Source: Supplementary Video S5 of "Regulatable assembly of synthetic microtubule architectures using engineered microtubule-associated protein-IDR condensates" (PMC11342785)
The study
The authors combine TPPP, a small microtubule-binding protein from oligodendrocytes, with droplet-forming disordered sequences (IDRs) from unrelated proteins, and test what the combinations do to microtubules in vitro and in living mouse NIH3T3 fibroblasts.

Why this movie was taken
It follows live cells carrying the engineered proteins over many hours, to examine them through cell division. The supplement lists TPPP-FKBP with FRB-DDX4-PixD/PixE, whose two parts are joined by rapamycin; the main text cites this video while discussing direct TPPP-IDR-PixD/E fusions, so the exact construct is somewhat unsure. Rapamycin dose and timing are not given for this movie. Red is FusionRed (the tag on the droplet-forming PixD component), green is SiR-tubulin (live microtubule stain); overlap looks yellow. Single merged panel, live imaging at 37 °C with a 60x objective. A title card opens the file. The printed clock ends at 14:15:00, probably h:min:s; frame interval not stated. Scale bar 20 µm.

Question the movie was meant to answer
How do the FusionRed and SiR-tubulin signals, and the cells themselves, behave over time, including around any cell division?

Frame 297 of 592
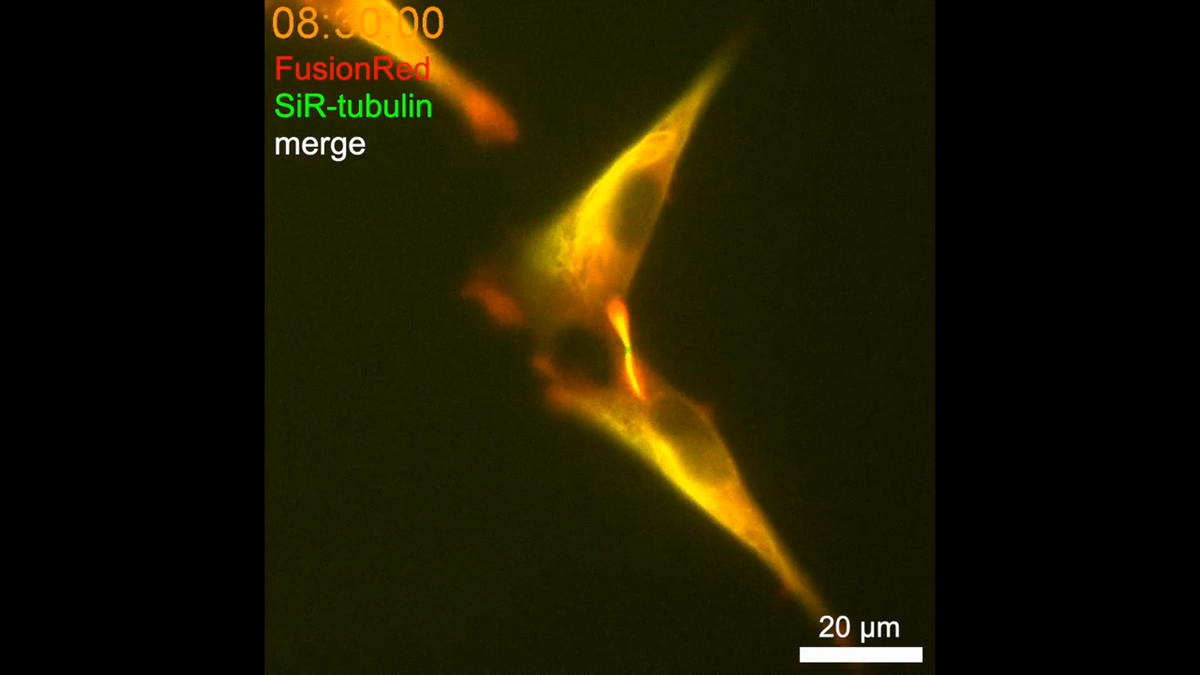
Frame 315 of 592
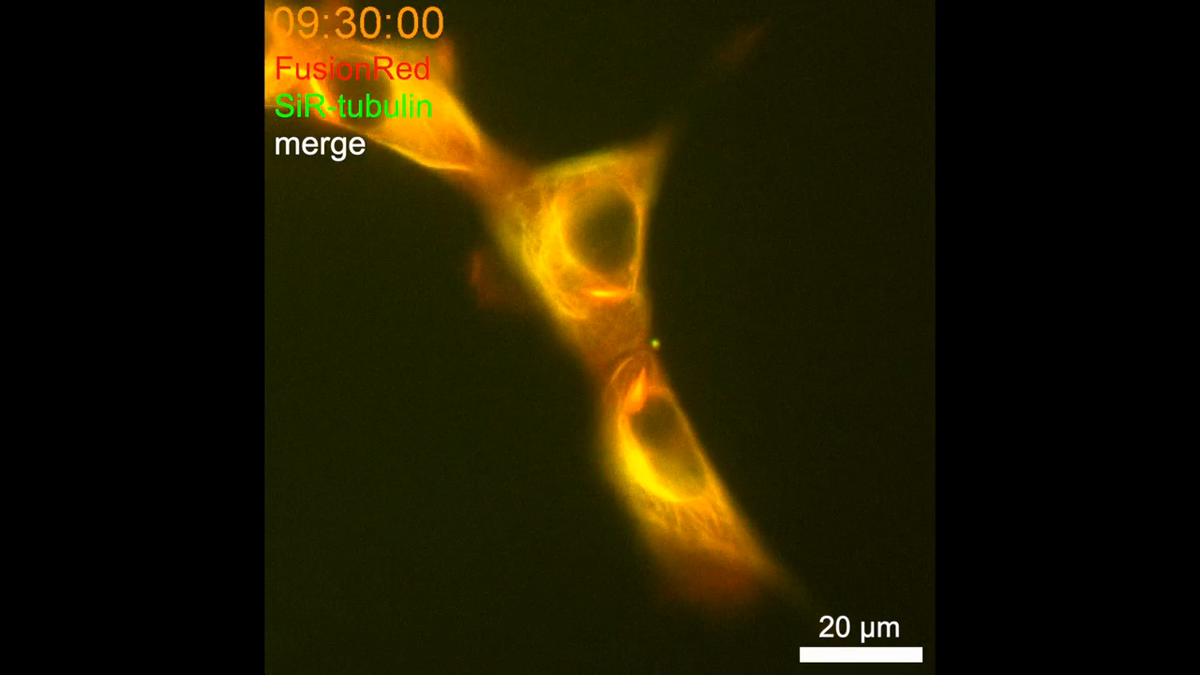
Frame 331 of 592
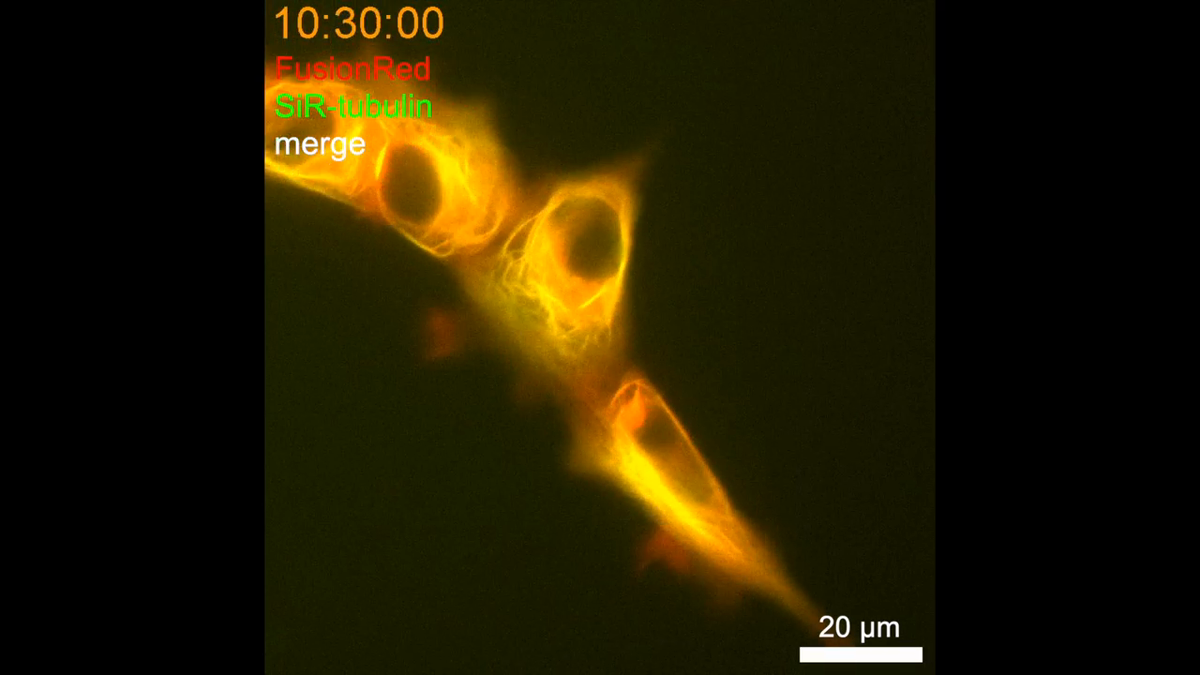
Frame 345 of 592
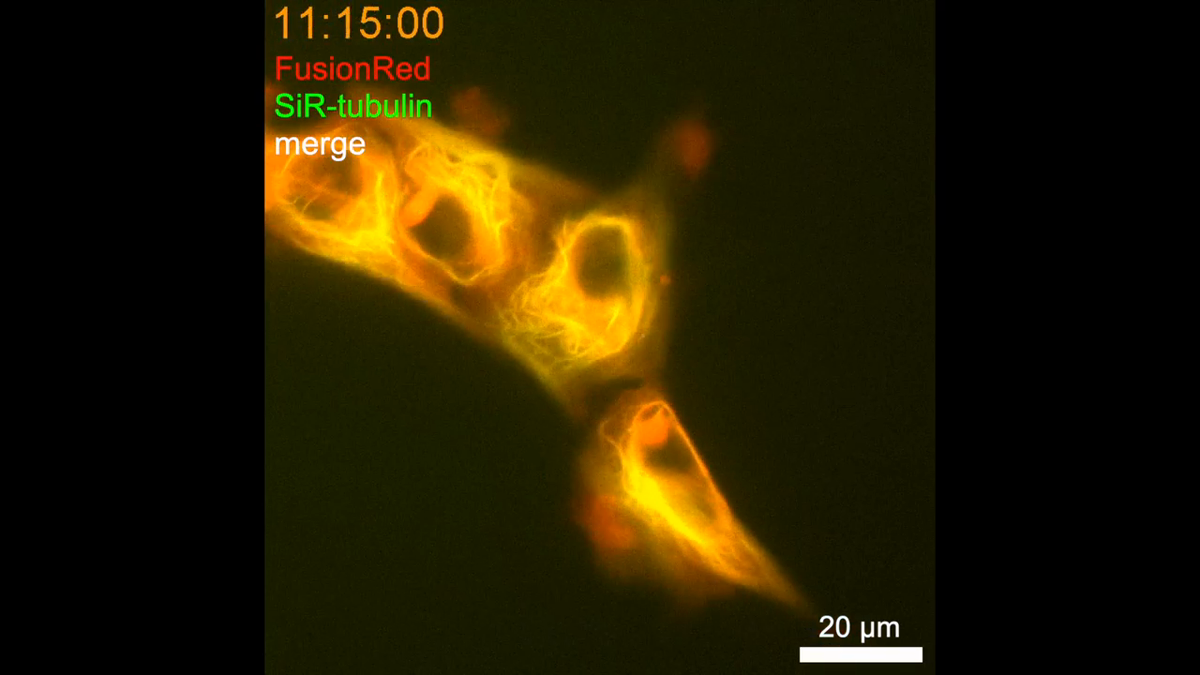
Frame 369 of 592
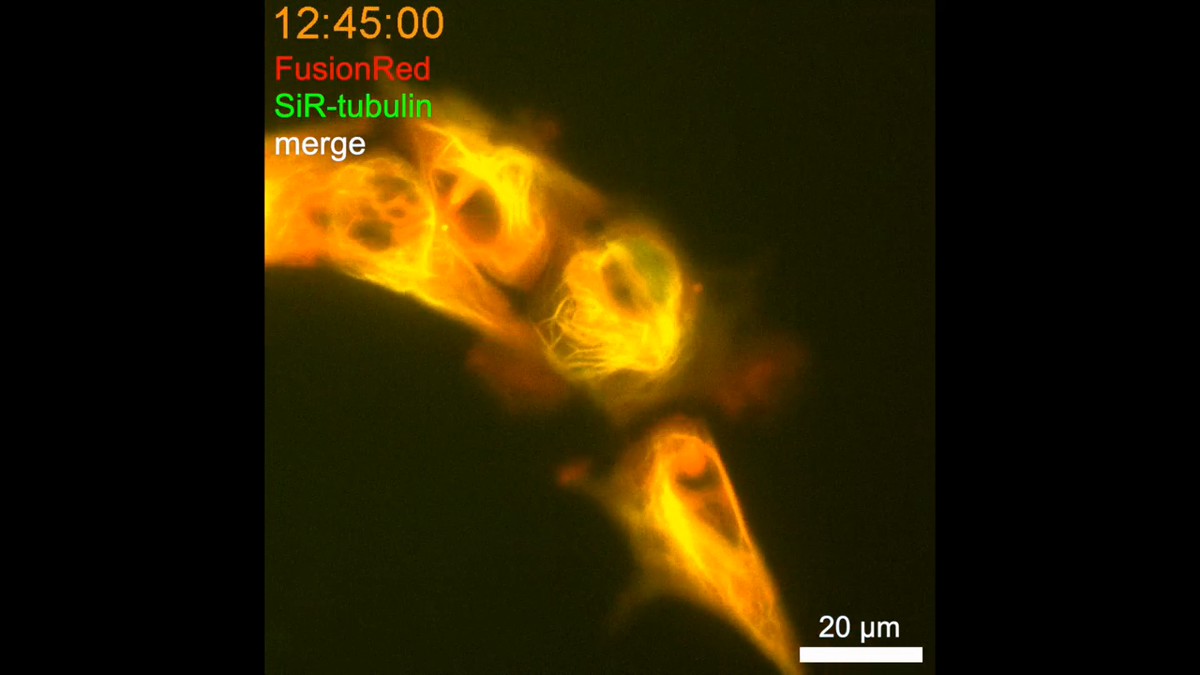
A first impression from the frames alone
A severed bridge arm survives for hours as a coated rod inherited by a daughter. Frames: both bridge arms carry PixD component (FusionRed) and SiR-tubulin. The bridge parts at about 9:00. A straight coated rod then lies beneath the upper daughter's nucleus at 9:30-9:45 and is still a short strand at 11:15; a probable piece remains at 12:45. Established knowledge: bridge microtubules are usually cleared after severing. Inference: the engineered crosslinker turns a transient division structure into a long-lived microtubule legacy, which is a different route of inheritance from sharing out the interphase cage. The arm slowly shortens, and nearby bundles make its late identity uncertain. SiR-tubulin may add stability.

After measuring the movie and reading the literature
A cut division bridge lingers inside a daughter
In one dividing cell carrying an engineered microtubule-bundling protein, one half of the cut microtubule bridge stayed as a loose rod inside a daughter for at least an hour and a quarter and probably two and a half, while the half in its sister lost about half its contrast within 45 minutes.

No test of cause could be run: the movies opened hold no usable division without the engineered bundler or without the tubulin dye. What follows is a description of four bridge arms in two divisions.

When an animal cell divides, the daughters stay joined by a thin bridge packed with microtubules, cut beside a small central body. The first reader proposed that an arm of this bridge survives for hours as a coated rod in one daughter.

In 1 of 4 arms this is largely right. In the first recording a double-labelled bridge, 13-14 um long, persists until 8:45. At 9:00 the arms are apart, and a midbody-like dot then lies outside the cells. In the upper daughter a straight tubulin rod, 3.4 and then 4-5 um long, moves beneath the nucleus and turns steadily. It is clear until 10:15. A 4-5 um line at 11:00-11:30 continues the rotation, and tracking backward from 11:30 returns to the same rod at 9:15-9:45. But the two tracks part by 25-28 pixels at 10:15-10:30, and against fairly optimised segments the late line ranks only at the 88th-93rd percentile. So survival is secure for 75 minutes and probable for two and a half hours. The claimed shortening is not seen, the 12:45 piece cannot be identified, and the red coat after cutting is only a lower bound because red is clipped.

The sister arm counts against a general rule. Its ridge strength halved between 9:00 and 9:45, from 80 to 40, while the upper rod went from 74 to 69. A rounded red-rich body later lies in its place. In the second division, one arm leaves a hooked stub and later V-shaped strands with a gap in tracking, and the other cannot be followed.

The bundler coats the bridge beforehand and is a natural candidate, but the sister carried it too. The dye or normal fibroblast behaviour is not excluded. HeLa bridges with the same dye remain sensitive to a depolymerising drug, which argues only weakly against the dye.

The paper says bundles disassemble at mitosis and reassemble afterwards, and describes the Fig. 4E bridge bundle as having 'reformed at the site of separation'. Figures 5, 6, S8 and S9 show no division. Nothing seen follows an arm after the cut. The nearest opened work outside it shows katanin loss makes midbody microtubules denser. What is left as new is small: one followed arm, one faster-fading sister, one suggestive repeat.

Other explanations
1) A new interphase bundle replaces the arm. For: 15-min sampling, forward/backward disagreement at 10:15-10:45, late brightness not exceptional. Against: at 9:00-9:45 it outranks 97-100% of optimised segments and both tracks agree there. Likelihood 0.1 to 10:15, 0.35 by 11:30.
2) SiR-tubulin (taxane-derived, established knowledge) or normal 3T3 behaviour preserves stumps. For: dye present, no control. Against: HeLa bridge microtubules with the dye still vanish under batabulin outside the central midbody, though stumps after abscission were not tested. As main cause 0.35; not excluded.
3) Tubulin turns over on a persistent template. FRAP of the bundler shows fast exchange (Fig. 4H) and says nothing on tubulin. 0.35, overlaps the best explanation.
4) Display artefact. Explains red clipping, not the unclipped green line. 0.02.
5) Midbody remnant. A separate outside dot coexists with both arms. 0.03.

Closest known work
Nearest opened: PMC11342785 (source). Same construct family and a bridge bundle pictured before separation; new here is following the arms after cutting and the sister difference, in one division. PMC10908825 (opened passages): SiR-tubulin imaging of microtubule cut and later membrane cut in HeLa; no engineered bundler, and no long-lived stump in the passages returned. PMC3841192 (opened passages): katanin p60 loss makes midbody microtubules denser and impairs cytokinesis; same principle, no inherited rod in the passages returned. PMC7160116 (opened passages): raised TPPP alters microtubule dynamics and delays mitosis; no bridge remnants in the passages returned. Not opened, listings only: PMC7525647, PMC7994562, PMC6639393 (midbody remnants, a different structure); PMC13308056 (condensates bundling microtubules in vitro).

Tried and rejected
Unconstrained line fitting and hand-set endpoints failed at 10:15-10:45. The first random-segment null was replaced by a fairer optimised one, which lowered the late ranks. Red/green ratio as proof of coating: red clipped. 12:45 piece: not identifiable. 'Slow shortening': not seen. S8 as control: no bright arm before parting. My earlier statement that the sister line disappeared is narrowed to 'weakens to about half'. The origin of the red body from the sister arm is by position only; it may be perinuclear cytoplasm.

